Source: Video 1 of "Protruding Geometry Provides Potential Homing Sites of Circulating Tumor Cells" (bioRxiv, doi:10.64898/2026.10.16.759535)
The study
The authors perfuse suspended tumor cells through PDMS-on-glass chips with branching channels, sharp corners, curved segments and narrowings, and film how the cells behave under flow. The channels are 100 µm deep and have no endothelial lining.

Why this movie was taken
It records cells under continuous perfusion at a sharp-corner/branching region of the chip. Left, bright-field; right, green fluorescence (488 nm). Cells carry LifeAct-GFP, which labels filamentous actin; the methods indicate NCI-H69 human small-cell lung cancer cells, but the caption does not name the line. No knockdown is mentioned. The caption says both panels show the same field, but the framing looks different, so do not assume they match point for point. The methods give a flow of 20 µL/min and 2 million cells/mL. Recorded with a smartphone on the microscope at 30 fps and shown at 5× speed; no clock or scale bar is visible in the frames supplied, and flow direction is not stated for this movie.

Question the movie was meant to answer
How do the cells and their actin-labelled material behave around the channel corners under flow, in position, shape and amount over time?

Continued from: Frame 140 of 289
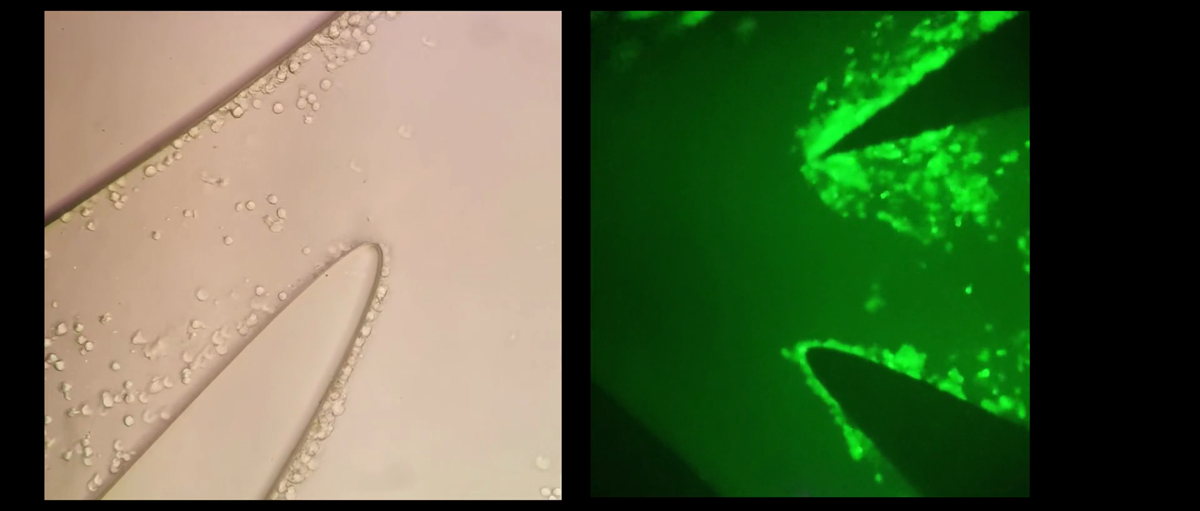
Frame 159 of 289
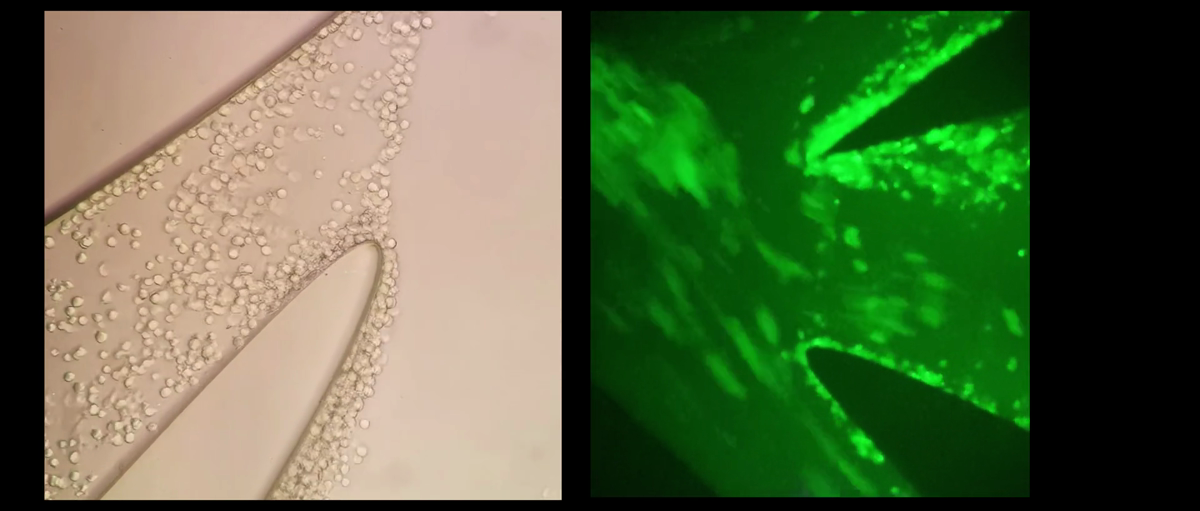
Slow-flow zones are now sorting tumor cells. In bright-field, a pulse crosses the open lumen and, almost from one frame to the next, hundreds of rounded cells fill the branch beside the straight wall and pile along the divider's other flank, while the faster lumen clears again. A chain of cells runs upstream from the tip, bounding the occupied branch; it probably marks the dividing streamline or a shear boundary. Soon afterwards the branch cells swing briefly back toward the tip before drifting downstream again, so the new population is mobile and not simply settled.

A burst also sweeps over the coated tip in the LifeAct-GFP field, mostly into the outer branch. The network inside that tip then retreats from mid-passage and hugs the inner flank. That tempers my capture reading: cells near the wall stayed, but the outer ones were largely shed or carried along. The dense lump inside the tip persists through lighter traffic, then shrinks as a larger, strongly smeared burst arrives, so fresh drag may be dislodging it. The less coated inner flank loses its larger clumps. On that wedge's outer flank, deposits stretch downstream at first, then the part nearer the tip draws back about a cell width, another sign that contacts can recoil.

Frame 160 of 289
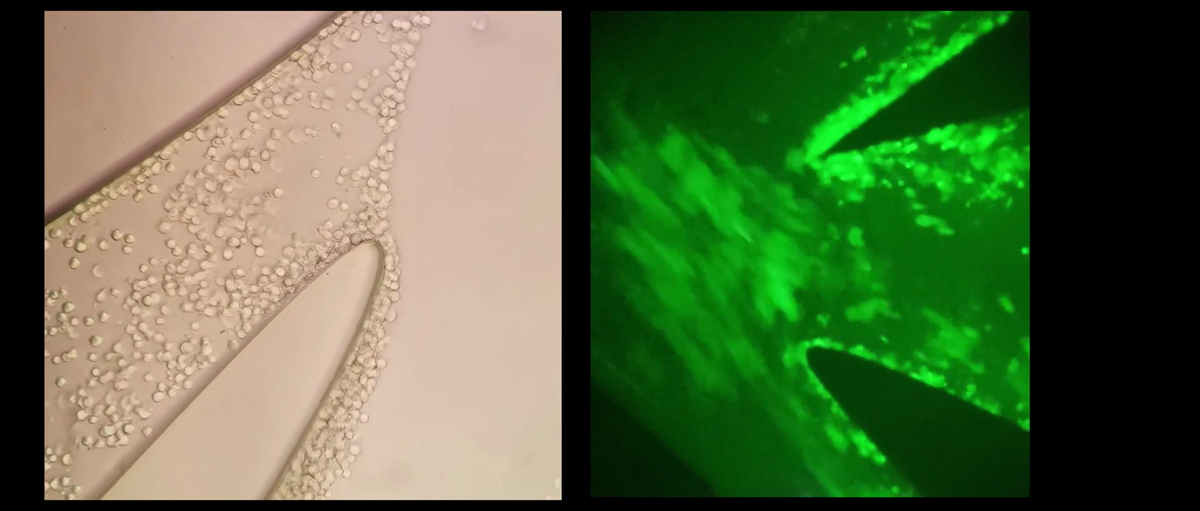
The burst is now crossing the open lumen, and its front has reached the opening between the wedges. The burst's main mass has travelled far toward the less coated wedge in one frame interval, while deposits on both wedges barely change. Its LifeAct-GFP-bearing clusters form long, parallel streaks, a sign of fast transport during exposure rather than stretched cortex. A compact lobe leads and looser strands trail behind, probably because cohesive aggregates and single cells ride streamlines of different speed.

Cells already inside the passage move less and appear as short, rounded bodies, supporting slower flow there. One clump now lies just off the coated wedge's inner layer; it could be shed from that layer or newly arrived. The tip lump does not shrink further, which weakens my suggestion that fresh drag was dislodging it, although the burst's main mass has yet to pass.

In bright-field, the branch population and boundary chain mostly persist with small shifts, so retention outlasts the pulse, at least briefly.

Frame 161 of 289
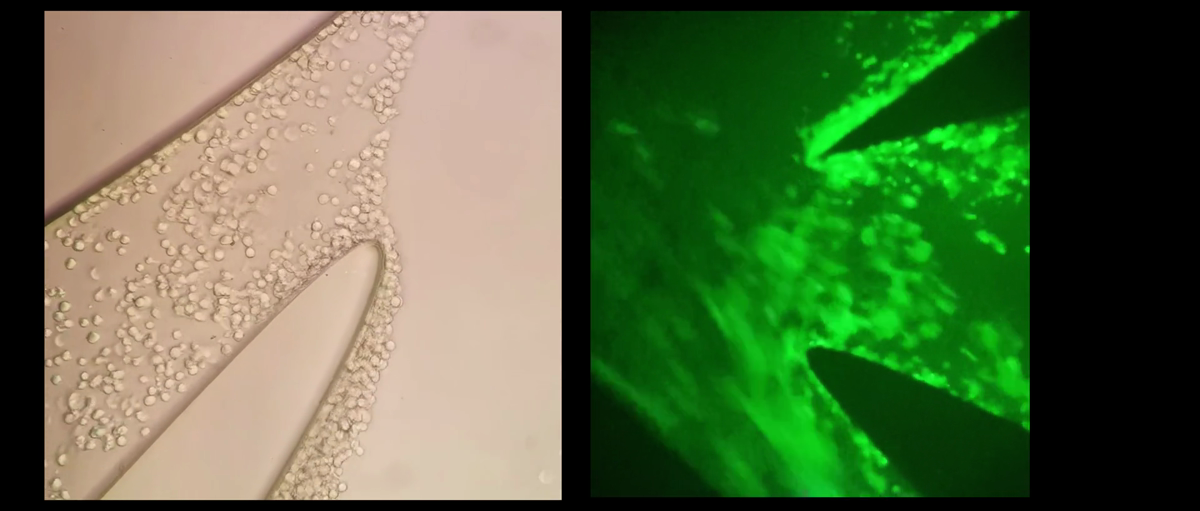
The less coated tip is now splitting the burst, and its two parts are moving differently. Toward the outer branch, LifeAct-GFP-bearing clusters merge into long, blurred streams, so these cells are still in fast transit. In the passage between the wedges, the diverted cells appear as shorter, rounder, loosely joined bodies, which fits slower flow and gives cohesive contacts more time to form. The lumen upstream largely empties, marking the end of this pulse.

Fresh material lies against the less coated tip and just inside it, but one frame cannot show capture. A darker gap separates much of the fast stream from the thin outer-flank layer, so most cells pass without touching it. The coated tip's lump persists, although most of the burst passed nearer the other wedge. The clump lying off its inner layer appears to have moved downstream, so it was probably unattached.

In bright-field, the layer on the divider's outer flank and the chain upstream both jump back by about a cell width, while the branch population edges downstream. The chain opens a gap, yet cells stay packed at the tip. Opposite motion on the two flanks suggests the flow split around the tip is shifting, or that linked cells are being pulled around it.

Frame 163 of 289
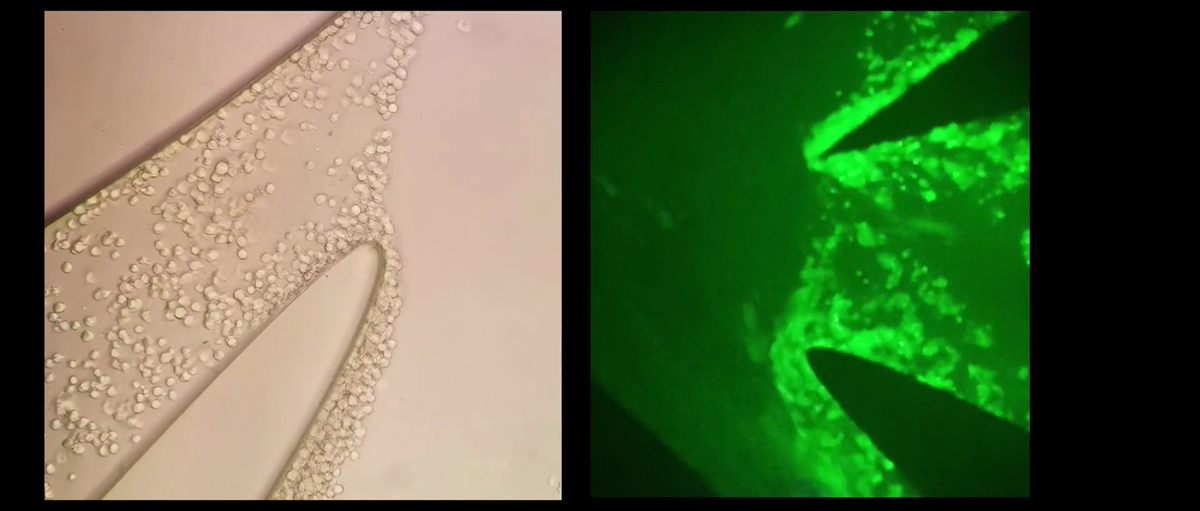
The tail of the burst is now being held up around the less coated wedge, so that name hardly fits any longer. The fast outer stream drains away, while slower LifeAct-GFP-bearing cells draw in around the tip and fill the gap I had noted beside the outer-flank layer, forming a thick, porous cuff over both flanks. My remark that most cells pass without touching this wedge therefore holds for the fast stream but not for its tail.

Cells in the cuff sharpen while smeared bodies still slip past its outer edge and through the passage. The slowing is thus local, probably from drag near the floor or wall and cohesive contacts, though lasting capture is unproven. From the tip, a ragged chain of cells reaches upstream across the passage opening, resembling the bright-field boundary chain and supporting a dividing streamline or shear boundary. Mid-passage thins into separate clumps.

The coated wedge's layers persist, and the bright-field population barely shifts.

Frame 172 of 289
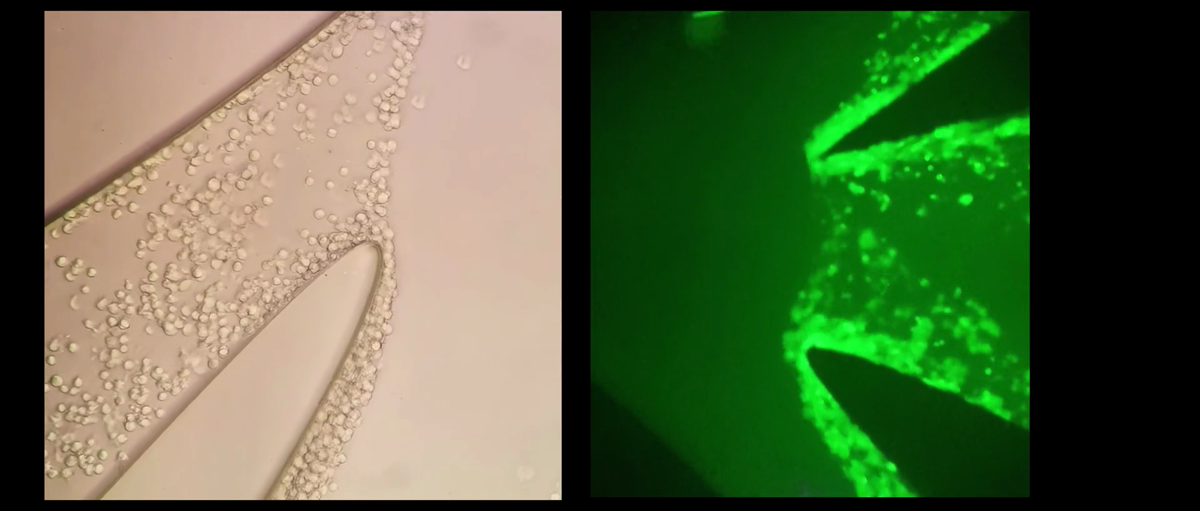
Shear is compacting the new cuff, so the cells nearest the wall are kept while the porous outer part is lost or drawn inward. On the less coated wedge's outer flank, the broad cuff narrows to a denser layer. On the coated wedge, the loose inner deposit likewise shrinks to a band against the wall. Slipping cell-cell contacts probably allow this, and brighter LifeAct-GFP along the walls fits closer packing without requiring new F-actin.

A smaller burst tests these layers. Most clusters leave fast along the lumen's far side, but one reaches the ragged chain beside the less coated tip, after which a bulky clump appears on the tip's inner side and settles against the wall. Local capture is likely, although rearranged cuff cells could contribute.

The chain thins, but one mid-passage clump stays fixed, probably on the floor or ceiling. In bright-field, the boundary chain and branch population largely persist while a few cells drift past outside them.

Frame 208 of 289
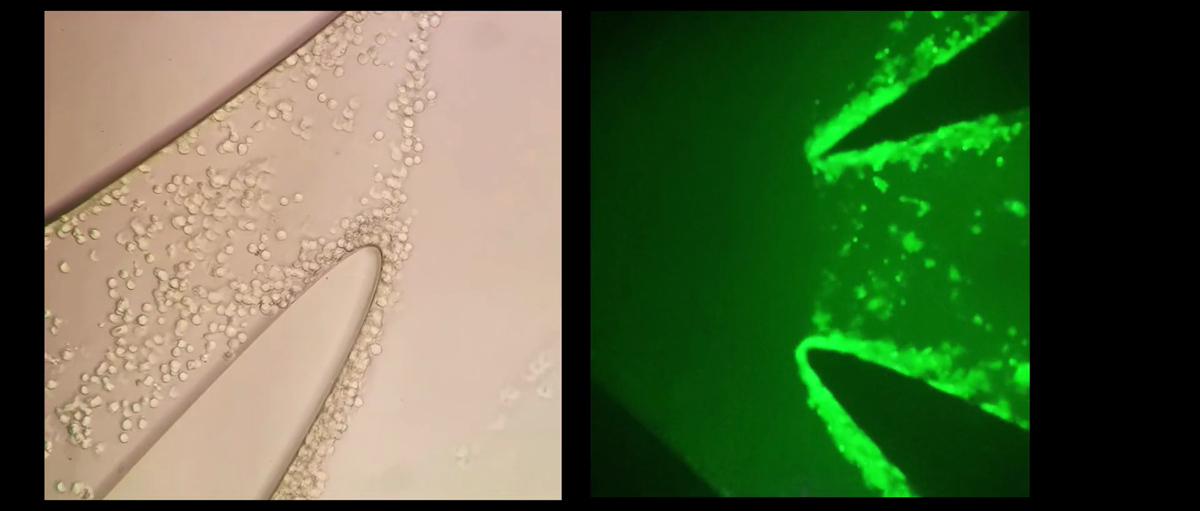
In bright-field, the slow-flow branch now reverses: cells that had drifted downstream move back toward the tip together. The population advances two to three cell widths, stalls for many frames, then in the last few frames retreats by about two cell widths, with neighbours keeping their order despite clear gaps between them. Just before, the outer-flank layer slides toward the tip; it then thins abruptly as cells bulge around the tip. One abrupt step cannot be followed, so some change may be unseen. Such a collective retreat is passive, not migration. It could be recoil of a stretched material linking the cells, or a pressure change that reverses flow in this branch. The boundary chain persists, but the straight-wall row thins.

In the LifeAct-GFP field, slow drag is thinning and smoothing deposits as supply falls. Around the less coated wedge, the rough cuff becomes a smooth layer, and the bulky clump on its inner flank flattens and spreads downstream. Contacts that slip before they break would explain this without actin remodelling. The mid-passage clump I called fixed was in fact creeping: it nearly holds at first, then steps downstream together with other deposits as sparse clusters pass. The ragged chain upstream breaks into scattered cells. Faint clusters streak through the far lumen without visible capture.

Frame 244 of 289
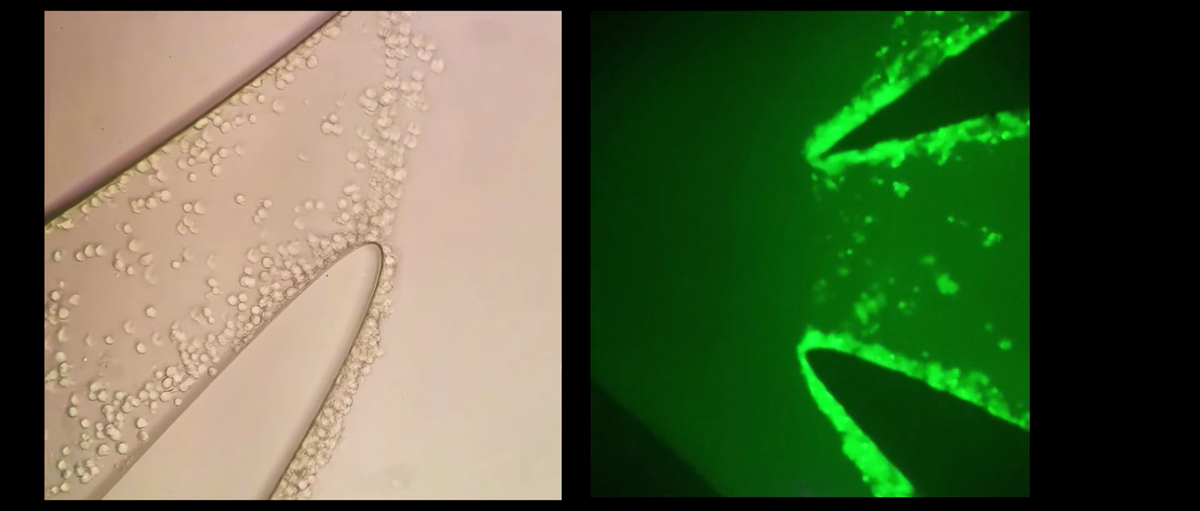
The slow-flow branch first releases its tumor cells downstream, then draws some back. In bright-field, the population pauses after its last retreat, runs downstream by about eight cell widths while thinning, then reverses near the end and returns about three cell widths toward the tip. During the return, the layer on the divider's outer flank moves the other way, away from the tip. The two flanks thus see-saw around the tip, as expected if flow shifts between branches or if one connected sheet slides around it. Retention here is delayed, back-and-forth transit, with cells along the divider and straight wall remaining longer. Late in the interval, scattered rounded cells cross the open lumen, and the narrow chain loosens, then broadens into a band several cells wide, probably including newcomers.

In the LifeAct-GFP field, no such swing appears. Cells between the wedges advance at different rates: a single cell outpaces the large clump, while a group near the less coated tip barely moves, which fits differing depth or floor contact. A short string of cells lengthens and separates into beads as its head moves ahead, so drag strains weak contacts.

Deposits on the less coated wedge thin near the tip, with thicker lumps farther along both flanks, as expected for sliding. Clusters passing the far wall are not retained.

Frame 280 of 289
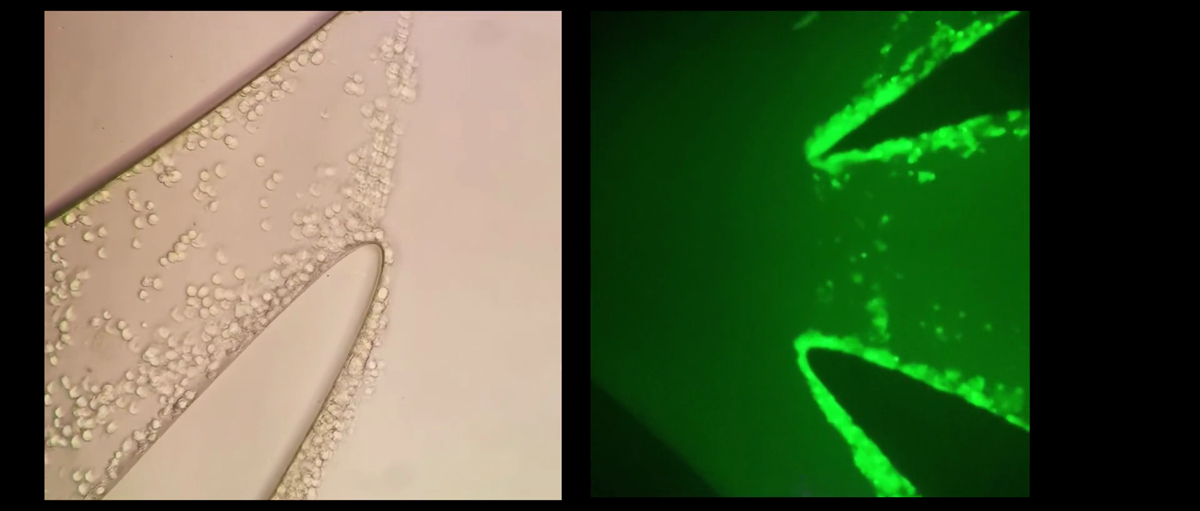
The branch cells keep swinging to and fro, and the chain upstream packs down at the tip. In bright-field, two clear reversals in the first half each carry branch cells about one to two cell widths back toward the tip while the outer-flank layer moves the other way; the field then quietens. Over the same period the broad band loosens upstream and a dense wedge of cells forms above the divider tip, and the branch-side layer thickens. Cells leaving the chain and cells returning from the branch could both supply it. The branch is therefore not simply emptying, but exchanging cells with the junction.

Between the LifeAct-GFP wedges, motion stays downstream. The large clump creeps at first, then speeds up, veers toward the less coated flank and leaves. A fainter clump also accelerates but veers the other way. Loss of weak floor or ceiling contact, or entry into faster, diverging flow, could explain both. A compact three-lobed group advances steadily without breaking up, so its contacts are probably stronger.

Near the less coated tip, the slow group reshapes into a column reaching toward the wall, possibly being recruited. Wall coats largely persist, with loose pieces sliding or thinning.

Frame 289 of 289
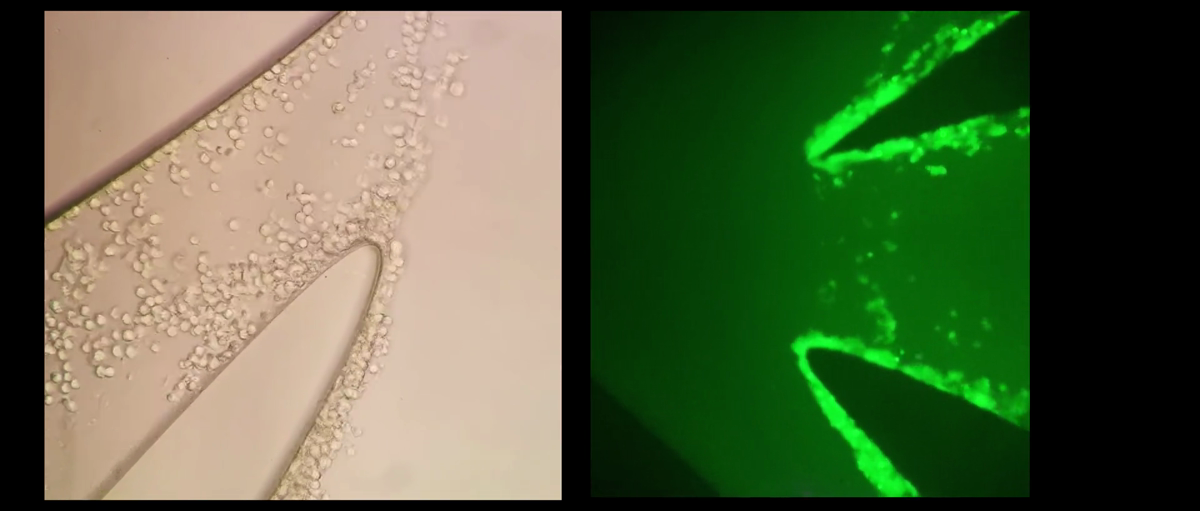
The slow-flow branch reverses once more, and this time the junction loosens as well. In bright-field, after a quiet spell, the branch cells step back toward the tip twice, by up to about two cell widths in mid-branch, while the outer-flank layer shifts slightly away from it. In the final frame many cells jump together: the branch-side layer pulls several cell widths back from the downstream corner, the boundary chain loosens and bows into the open lumen, a few cells lie beyond it, and the outer-flank cells nearest the tip move toward it. This repeats the earlier to-and-fro, but as a larger and more abrupt jump. It is passive transport rather than migration. Backflow or a moving dividing streamline could drive it; a stretched material linking cells to the tip could also recoil. Coherent motion of cells separated by clear gaps does not distinguish these, because fluid or an unseen material could couple them.

LifeAct-GFP-bearing cells between the wedges still creep forward, the three-lobed group intact, so the other field shows no matching reversal, though panel timing is uncertain. The column near the less coated tip bends downstream and appears to meet the wall, so recruitment is likelier but unproven. Both coats largely hold, showing that wall-adjacent cells resist disturbances that move looser ones.

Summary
Pulsed delivery, local slow flow and weak, deformable cohesion appear to determine where these tumor cells stop. Times are frame numbers because no clock is visible. At frame 1, LifeAct-GFP-bearing cells already coat one wedge thickly and the other sparsely. Pulses divide at the tips, and by frame 27 part of one joins the coat as a mound, which compacts by frame 63. At 60–74 a small clump on the sparse wedge draws back toward the tip after a cluster passes, while its neighbours on that wall do not. In 126–140 a larger burst splits among branches: one aggregate tears into two lobes, the slower joining clumps near the coated wedge. In 159–163 another burst leaves a porous cuff around the sparse wedge; by 172–208 it narrows to a wall layer that persists to frame 289. Bright-field cells swing around the tip, pile up and largely clear (86–124), then rapidly refill a branch bounded by a loose chain (147). That population repeatedly drifts downstream and swings back (about 150, 205–209, 239–244, 249, 258–260, 285–289), often while cells on the divider's other flank move the opposite way. Deposits therefore reflect a changing balance of arrival, sliding, reversal and loss.

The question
Partly answered. Cells accumulate at tips and along flanks, but many only pause. LifeAct-GFP-bearing area rises in bursts (133, 163), then partly falls; the sparse wedge's visible flanks go from roughly one-third (outer) and one-eighth (inner) occupied to nearly continuous (1 versus 289). Deposits change from scattered cells to porous cuffs to compact bands (163, 172, 208), and suspended aggregates tear or travel intact (133, 280). Position is partly reversible: clumps and whole cell populations stretch or drift downstream, then return. The movie does not resolve cortical actin, show the material between cells, measure adhesion, or separate elastic recoil from changing flow. Panel correspondence is uncertain, so brightness cannot be read as F-actin change.

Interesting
1. Retreat after extension recurs in both fields. In the LifeAct-GFP field, one clump moves toward the tip while its neighbours stay or move downstream (60–74), favouring an elastic link, with moderate confidence. In bright-field, opposite motion on the two flanks (160–161, 238–260) also fits flow shifting between branches, so confidence in elasticity there is low. Test with tracer beads and outlet pressure recording during reversals, and with matrix-digesting or actin-disrupting treatment.

2. The sparse wedge gains little until about frame 90, then fills through successive pulses (inner flank mostly by 124–140, outer fully by 163–172). Arrested cells may seed further capture. Confidence is low to moderate, because supply also rose. Test by delivering equal pulses to bare and pre-coated tips, with and without blocking cell-cell adhesion.

3. A chain of cells marks the edge of the occupied bright-field branch, opens, refills and bows outward (147–289). It may trace a dividing streamline or a strand anchored at the tip. Its persistence is clear; its cause is not. Test with flow simulation, and with imaging of membrane and extracellular matrix at higher resolution.

